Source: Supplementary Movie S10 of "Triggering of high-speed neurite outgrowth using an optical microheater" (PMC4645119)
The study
The authors focus a 1,455-nm infrared laser, which water absorbs strongly, to warm a small region near cultured rat hippocampal neurons under the microscope. They ask how neurites respond to local heating and test the roles of calcium, microtubules, actin and molecular motors.

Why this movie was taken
It is the control, without drugs, for movies in which cytoskeletal drugs were added. The neuron was cultured for 4 days, expresses tubulin-GFP (green, microtubules) and is stained with CellMask (magenta, cell membrane). Single panel, confocal fluorescence. The base temperature was 36 °C and the laser power 22 mW. A yellow circle marks the heat source. The printed clock (min:s) runs from -00:30 to 01:31, about 0.6 s per frame over 202 frames; heating probably starts at 00:00 and lasts about 60 s, but the movie's caption does not give these times. Scale bar 10 µm.

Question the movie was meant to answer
Do the microtubules and the cell membrane change before, during and after local heating, and if so how, where and when?

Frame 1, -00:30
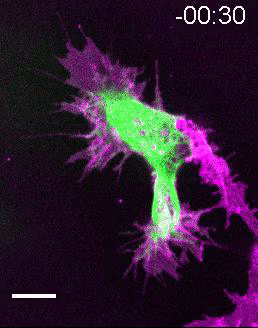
This young hippocampal neuron is still building its processes, and before heating it shows the usual division between a microtubule-filled core and a thin, mobile margin. Tubulin-GFP fills the soma and one short, thick neurite, about 15 µm long, where it brightens along the flanks and in lengthwise streaks, probably microtubule bundles mixed with unpolymerised tubulin. The signal falls steeply where the neurite opens into its growth cone. Beyond that, CellMask dominates pointed filopodia and thin veils, and a similar fringe spreads from the far side of the soma. A faint tubulin-GFP haze already reaches these margins, probably mostly free tubulin with a few stray microtubules. In other growth cones, actin polymerisation pushes such edges outward while membrane tension and myosin drive retrograde flow; microtubules stay mostly central, and only some explore the periphery (PMC6225807). The dark spots in the soma are probably vesicles or other organelles that exclude tubulin. A neighbouring process carries CellMask but little or no tubulin-GFP, so it likely belongs to a non-expressing cell; it touches the soma, and a thin strand seems to link it to the growth cone.

No heat source is marked yet, so this is the baseline at 36 °C. Local warming will test whether membrane and microtubules advance, retract or reorganise together, since polymerisation, motor activity and calcium handling all depend on temperature.

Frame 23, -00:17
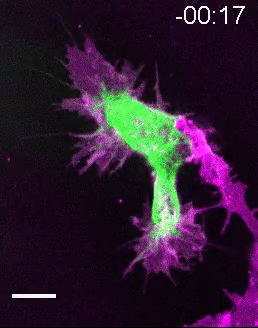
The growth cone is remodelling vigorously before any heating, so rapid edge movement is part of this neuron's baseline. On the side facing the neighbour, membrane filled the gaps between filopodia within about 10 s, turning separate spikes into a broad, scalloped veil with a bright rim. Branched actin polymerisation probably drives this, using the filopodia as scaffolds; the rim may be membrane folding or ruffling as protrusion gives way to retrograde pull. Protrusion is local rather than coordinated: the cone's forward edge gains little or pulls back slightly, and some spikes beside the new veil shorten or are absorbed. The fringe across the soma also reshapes, its upper lamella narrowing and its lower spikes shortening, while the neighbour extends one side filopodium.

The tubulin-filled soma and neurite barely change shape, and tubulin still thins out at the base of the cone. Membrane and actin can therefore reshape the margin within seconds without visible microtubule advance. A heating response must exceed this fluctuation or carry tubulin with it.

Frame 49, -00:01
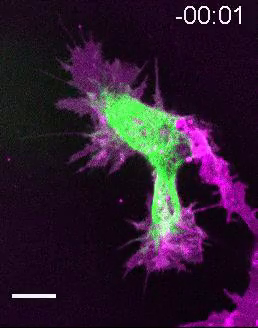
Still unheated, the neuron keeps reshaping its margins while its microtubules make almost no headway into the growth cone. A narrow tubulin-GFP tongue in the side of the cone away from the neighbour brightens and sharpens, its brightest part reaching about 1 µm further, but its faint tip stays where it was. More tubulin entering an existing track, or a small bundle tightening as the membrane around it changes, would fit this better than sustained microtubule growth. A heating response in the microtubules would therefore have to move the tip, not just brighten it.

Around the tongue, the cone's forward spikes shorten or are absorbed as membrane fills the gaps beside them, leaving a blunter edge. CellMask brightens there, probably because membrane ruffles or folds, while the cone's total spread hardly changes. The soma's upper fringe fills in slightly, but its lower fringe, the part that faces away from the neighbour, draws in by roughly a fifth. The neighbour's side filopodium bends, then withdraws. The strand linking neighbour and cone persists. The soma and neurite shaft hold their shape, so remodelling stays confined to the margins just before the expected heating.

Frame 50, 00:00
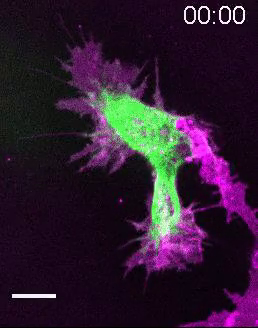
The neuron has not visibly changed in the second or so before the clock reaches zero, so this is effectively its last baseline state. The narrow tubulin-GFP tongue still reaches into the side of the growth cone away from the neighbour, no further than before, while the rest of the cone beyond the neurite's end remains mostly CellMask-labelled membrane. The cone's blunt edge, the soma's fringes and the strand to the neighbour also hold; differences in fine filopodia are within frame-to-frame flicker.

No heat-source circle is drawn yet, so this frame does not confirm that the laser is on. In other infrared-heating work, water near the focus warms within a fraction of a second, whereas membrane protrusion and microtubule growth take seconds to show. An unchanged cell here therefore says nothing yet about heat sensitivity. The present tongue tip and cone edge are the positions from which any response should be measured.

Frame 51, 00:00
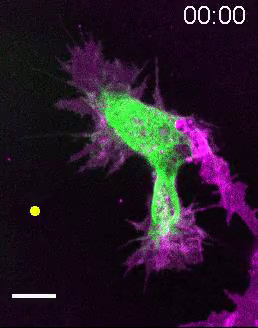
The neuron is now being heated, but its shape has not yet responded. CellMask dims by roughly 10-20% within this one frame, in this neuron and its non-expressing neighbour alike, and tubulin-GFP dims too. So sudden a loss in separate cells is thermal dimming of the labels, a crude thermometer, rather than loss of membrane or tubulin. The heat-source mark appears on bare substrate, about 25 µm to the side of the neurite that faces away from the neighbour and about 14 µm from the soma's lower fringe, so no part of the cell sits at the focus. The warming is not small, though: the authors' companion movie with isotherms, at 18 mW, marks rises of about 8 °C at 17 µm and 7 °C at 28 µm. At 22 mW this neuron probably warms by some 7-10 °C, with only a few degrees between its near and far sides.

Less than a second is too short for actin-driven protrusion or microtubule growth to move an edge appreciably. Accordingly, the tubulin-GFP tongue, the cone's blunt edge and the fringe spikes hold their positions. The soma's long filopodium looks fainter because its label has dimmed; it has not retracted. A directed response would show as membrane or tubulin favouring the heated side.

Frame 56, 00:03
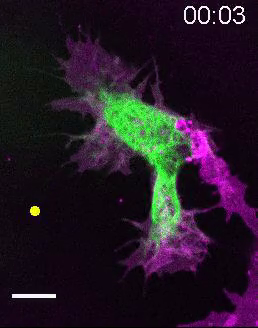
The neuron's membrane margin spreads on every side within about 3 s of heating, while its microtubule-filled core holds still. The growth cone gains up to about 1 µm forward, somewhat less on the flank away from the source and least on the heat-facing flank. The soma's upper lamella broadens and a nearby spike lengthens by about 2 µm. The lower fringe, nearest the heat, stops drawing in and grows by about a third as membrane fills the gaps between its spikes. Before heating, cone and upper lamella held their areas within a few per cent; now all three margins expand together by about 15-30%, so a spontaneous burst is unlikely. The soma outline and neurite shaft stay put, so this is not an image shift.

Faster actin polymerisation in warmed lamellipodia probably drives it, perhaps aided by weaker myosin pull or slower retrograde flow; the movie cannot separate these. The nearest fringe responds most, but protrusion points outward everywhere rather than toward the source. CellMask has dimmed by about a third near the source and a quarter on the far side, which fits a shallow temperature gradient.

The soma's long filopodium stays in place, dimmer, while a short new side branch grows from near its base. Tubulin-GFP advances by no more than about 1-2 µm in the cone, so membrane leads.

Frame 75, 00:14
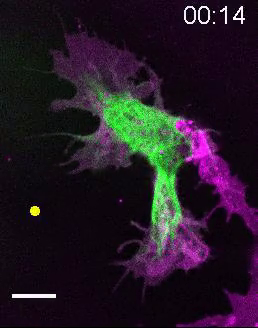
Microtubules, or at least tubulin, now follow the membrane outward. Over about 11 s the narrow tubulin-GFP tongue moves roughly another 1 µm into the growth cone, and a new finger of 1-2 µm appears on the neighbour's side. A similar streak enters the soma's upper lamella. Tubulin-GFP also strengthens by about a fifth to a quarter throughout the cone margin and lower fringe, though CellMask does not brighten there. Advance at opposite ends, now moving the tongue's tip as it did not before heating, favours a general effect of warming. Faster polymerisation, motor-driven sliding or weaker retrograde flow could each contribute, and free tubulin probably adds to the diffuse gain.

The upper lamella spreads most, widening both ways and webbing over neighbouring filopodia until it covers about a third more area than before heating, while the cone's forward margin rounds and advances about 2 µm. The lower fringe has already peaked and begun to recede. On the cone's heat-facing side the upper veil thins to spikes, one curling, while the lower flank broadens; forward growth exceeds both, so growth is not steered toward the source. The strand to the neighbour slackens and kinks, suggesting lost tension.

The soma's long filopodium persists, and the side branch near its base lengthens, remaining separate from it.

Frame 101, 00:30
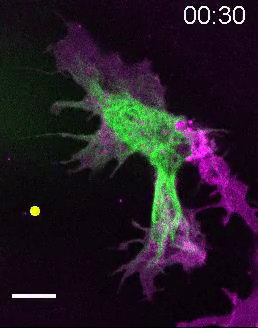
The neuron's margins stop spreading about a third of the way through heating and split into advancing and retreating sectors, while tubulin keeps moving outward. Cone and upper lamella reach their greatest area by about 00:20, roughly a third above baseline, then shrink although warming continues, so the burst of sheet growth is transient. In the growth cone, membrane fills along a forward filopodium and builds a tapered lobe, gaining about 3 µm mostly by 00:22 and then holding. Meanwhile, the edge between this lobe and the neighbour-side one draws back into a deep notch. CellMask brightens in a band within the neighbour-side lobe, probably folded or ruffled membrane as myosin-driven flow catches up with actin assembly. The soma's upper lamella divides similarly, its middle edge retreating while a hole on its right flank closes.

Tubulin-GFP fingers sharpen into distinct strands and lengthen. The forward one gains nearly 2 µm, and by about 00:22 the neighbour-side one extends several micrometres along the bright membrane band, with more GFP than CellMask bleed-through explains. Microtubules probably grow or slide along actin there and consolidate into bundles. The streak entering the upper lamella strengthens and reaches further. Still, neither end turns toward the heat.

The strand to the neighbour lengthens as the cone's side spike withdraws, so its slackening was temporary.

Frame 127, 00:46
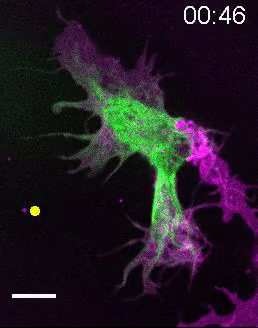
The growth cone is shifting from sheet-like to spiky protrusion while heating continues, and tubulin goes on accumulating in what remains. The forward lobe narrows to a bent stalk with a splayed tip, and the neighbour-side veil thins and pulls in, exposing ribs and a looped flank strand. From about 00:38 that lobe sends out a forward spike roughly 5 µm long, while a heat-facing filopodium extends by about 3 µm. The soma's upper lamella likewise retreats between new spikes. Probably branched actin yields to bundled actin as flow or myosin clears the sheet; some spikes may be pre-existing ribs left exposed.

The forward tubulin-GFP strand holds at the stalk's base, while the curved strand in the neighbour-side lobe lengthens by about 1 µm. More broadly, tubulin-GFP rises relative to CellMask across the cone margin, the soma's fringes and the forward branch on the heat-facing side. Even as membrane recedes, microtubules or free tubulin therefore keep entering the margin, and narrowing protrusions probably gather them.

Protrusion on opposite sides still argues against steering toward the heat. A non-expressing cell beyond the cone also becomes spikier, consistent with general warming or ordinary cycling.

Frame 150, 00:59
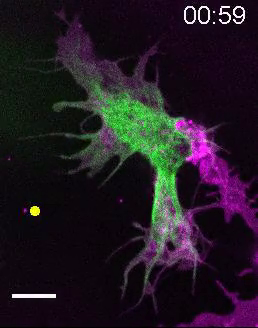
Toward the end of heating, the growth cone is resolving into slender branches, and tubulin extends into several of them. Tubulin-GFP advances roughly 3-4 µm down the forward stalk as its membrane thins, and the splayed tip gives way to long, fine filopodia. GFP gains on CellMask there, and thinning alone should lower the share of internal tubulin relative to surface membrane, so real entry is likely. Microtubules probably polymerise or are motor-driven along bundled actin as the sheet clears. The forward branch on the heat-facing side lengthens and carries similarly rising GFP, and the strand in the neighbour-side lobe lines up with its forward spike, which also gains GFP. A gap widens between tubulin strands at the cone's base.

The uppermost heat-facing filopodium shortens and the one below it holds while forward ones lengthen, so outgrowth still does not favour the source. The soma's upper lamella continues to narrow between lengthening spikes; its tubulin streak gains little length, but GFP there still strengthens. Tubulin enrichment is thus margin-wide, with distinct strands in only some places. The soma and neurite shaft keep their shape. This entry exceeds the baseline change, supporting a warming effect without excluding spontaneous growth.

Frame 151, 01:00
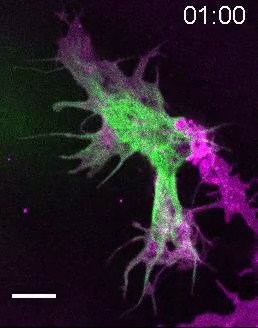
Heating has just ended and the neuron is cooling, but its shape has not yet responded. As the source mark disappears, CellMask brightens by roughly a quarter within one frame and tubulin-GFP recovers too, the reverse of the dimming at onset; the neighbour brightens with them. The labels thus report that temperature is already falling. The tubulin-GFP strand still runs down the growth cone's forward stalk, the gap between strands at the cone's base persists, and the slender branches and the soma's spiked fringes hold their positions. The microtubules and membrane built up during warming therefore do not collapse at once; any reversal would have to come through slower polymerisation, motor activity and retrograde flow.

Several fine filopodia of the soma look crisper, and one on its upper lamella appears longer, because their labels shine brighter on cooling rather than because they grew. With the thermal dimming lifting, tubulin-GFP in the growth cone and soma margins is clearly stronger than before heating, whereas CellMask there is about the same or slightly weaker, so the tubulin gain during warming is not a dimming artefact. The present strand and branch tips are the reference for recovery: retreat would suggest the advance needs continued warmth, persistence that it has been stabilised.

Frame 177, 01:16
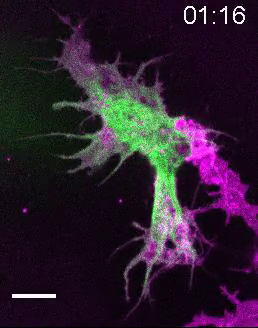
After warming has ended, the growth cone's membrane draws in selectively while its microtubules largely stay put. The tubulin-GFP strand still reaches down the forward stalk, roughly a tenth fainter, without clear advance or collapse over 16 s. In the cone and lower fringe, the share of tubulin-GFP relative to CellMask, which climbed throughout heating, now stops climbing; only the narrowing upper lamella still gains. Tubulin entry therefore seems to need the warmth, whereas keeping the tubulin does not. The microtubules are perhaps held by bundling or by association with actin; slower depolymerisation could still follow.

Around them, the thin veil at the front of the neighbour-side lobe withdraws, its forward spike shortens slightly and one arm of the stalk's splayed tip pulls back several micrometres, while the other arm holds or gains slightly. The soma's upper lamella narrows and its tip retreats about 2 µm, and a tapered spike thins while lengthening, so the margin is still remodelling, not simply shrinking.

Slower actin assembly at restored baseline temperature, with retrograde flow continuing, could produce this. But the sheets were already thinning during heating, and the non-expressing cell beyond also withdraws slightly, so ordinary cycling remains possible.

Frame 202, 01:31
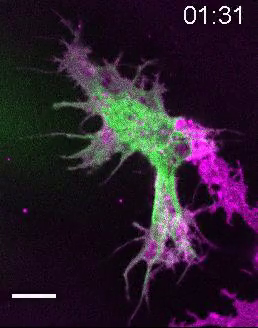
The growth cone keeps its microtubules about 30 s after heating ended, while its membrane goes on remodelling. The tubulin-GFP strand still runs down the forward stalk without clear growth or collapse, and tubulin-GFP stays high relative to CellMask across the margins. This strengthens the case that the advance outlasts warmth, although slower loss could follow beyond the movie. The stalk's longest filopodium gains about 1 µm, while the neighbour-side lobe thins and its forward spike swings toward the stalk and shortens, probably as retrograde flow outpaces actin assembly there.

The soma's upper lamella shrinks and becomes more jagged as some filopodia shorten and a gap opens in the adjoining fringe. The neighbour, meanwhile, raises a side spike by about 01:23 and then forms small openings on both flanks, probably as protrusions meet or thin sheets part. The non-expressing cell beyond sends out spikes by several micrometres, so cooling does not cause general retraction. Membrane cycling thus continues in every phase. What sets heating apart is the abrupt, transient spread of all this neuron's margins and the tubulin that entered and stayed, still without steering toward the source.

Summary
This young neuron keeps microtubules in its soma and short neurite, while a thin margin, probably actin-driven, explores around it. From -00:30 to 00:00, membrane sheets and filopodia already turn over within seconds, with little net change in cone area, and a narrow tubulin-GFP tongue brightens with little or no tip advance. At 00:00 both labels dim at once in all cells, marking the temperature rise. Within about 3 s growth cone, upper lamella and lower fringe spread together by 15-30%. The lower fringe peaks by about 00:08 and the others near 00:20, about a third above baseline; all then recede during continued heating, and sheets become slender branches. Tubulin follows: fingers enter the cone by 00:14, a strand runs through the neighbour-side lobe by 00:30, and the forward stalk's strand gains 3-4 µm more by 00:59. When heating ends at 01:00 the labels rebound; membrane keeps cycling and the strands largely persist to 01:31. Faster polymerisation, motor-driven sliding or weaker actin flow could let microtubules follow, and bundling could then hold them. Soma and shaft outlines barely change.

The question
The movie answers largely for how, where and when, less for cause. Two changes stand out from baseline. Membrane spreads abruptly and transiently in every margin from 00:00, beyond the earlier fluctuation. Tubulin-GFP in the margins then rises through heating, to about 1.6-1.9 times its earlier level once the labels recover, while CellMask does not rise; the gain stops in the cone and lower fringe on cooling and is kept. Neither clearly turns toward the source, perhaps because the gradient across the cell is shallow: probably 7-10 °C of warming everywhere, judging from the authors' isotherm movie at 18 mW. In the companion movie with colchicine and taxol, equally heated and dimmed, margin tubulin stays low although membrane remodels, which argues against a dye artefact and for a need for normal microtubule dynamics. With cytochalasin D, tubulin rises less. Each is a single recording of a different cell, there is no unheated run of equal length, and tubulin-GFP cannot fully separate polymer from free tubulin.

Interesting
1. CellMask-rich, tubulin-poor patches lie in the growth cone and soma margins at 00:59 and 01:31; in the cone, tubulin-poor spots are already present by 00:14. They could be macropinosomes or other endosomes forming as sheets fold, or simply ruffles or dye uptake over time. Low to moderate confidence. Test with fluorescent dextran, endosome markers and unheated controls.

2. Tubulin-GFP rises throughout the soma's fringes and filopodia during heating, not only along strands, while the brightest part of the core dims. CellMask loss cannot explain it, since GFP itself rises and non-expressing cells gain none. It could be free tubulin, microtubules, or thicker margins as sheets contract. High confidence in the rise, low in its form. Test with EB3 comets, a cytosolic reference dye and z-stacks.

3. Three cone branches gain tubulin-GFP; the forward stalk and the heat-side branch keep their form to 01:31, while the neighbour-side spike swings and shortens. Microtubule capture may help a branch survive, but tubulin entry alone does not guarantee it. Moderate confidence in the persistence, low in the selection. Test by imaging actin and EB3 for longer, with low-dose nocodazole or local microtubule disruption.

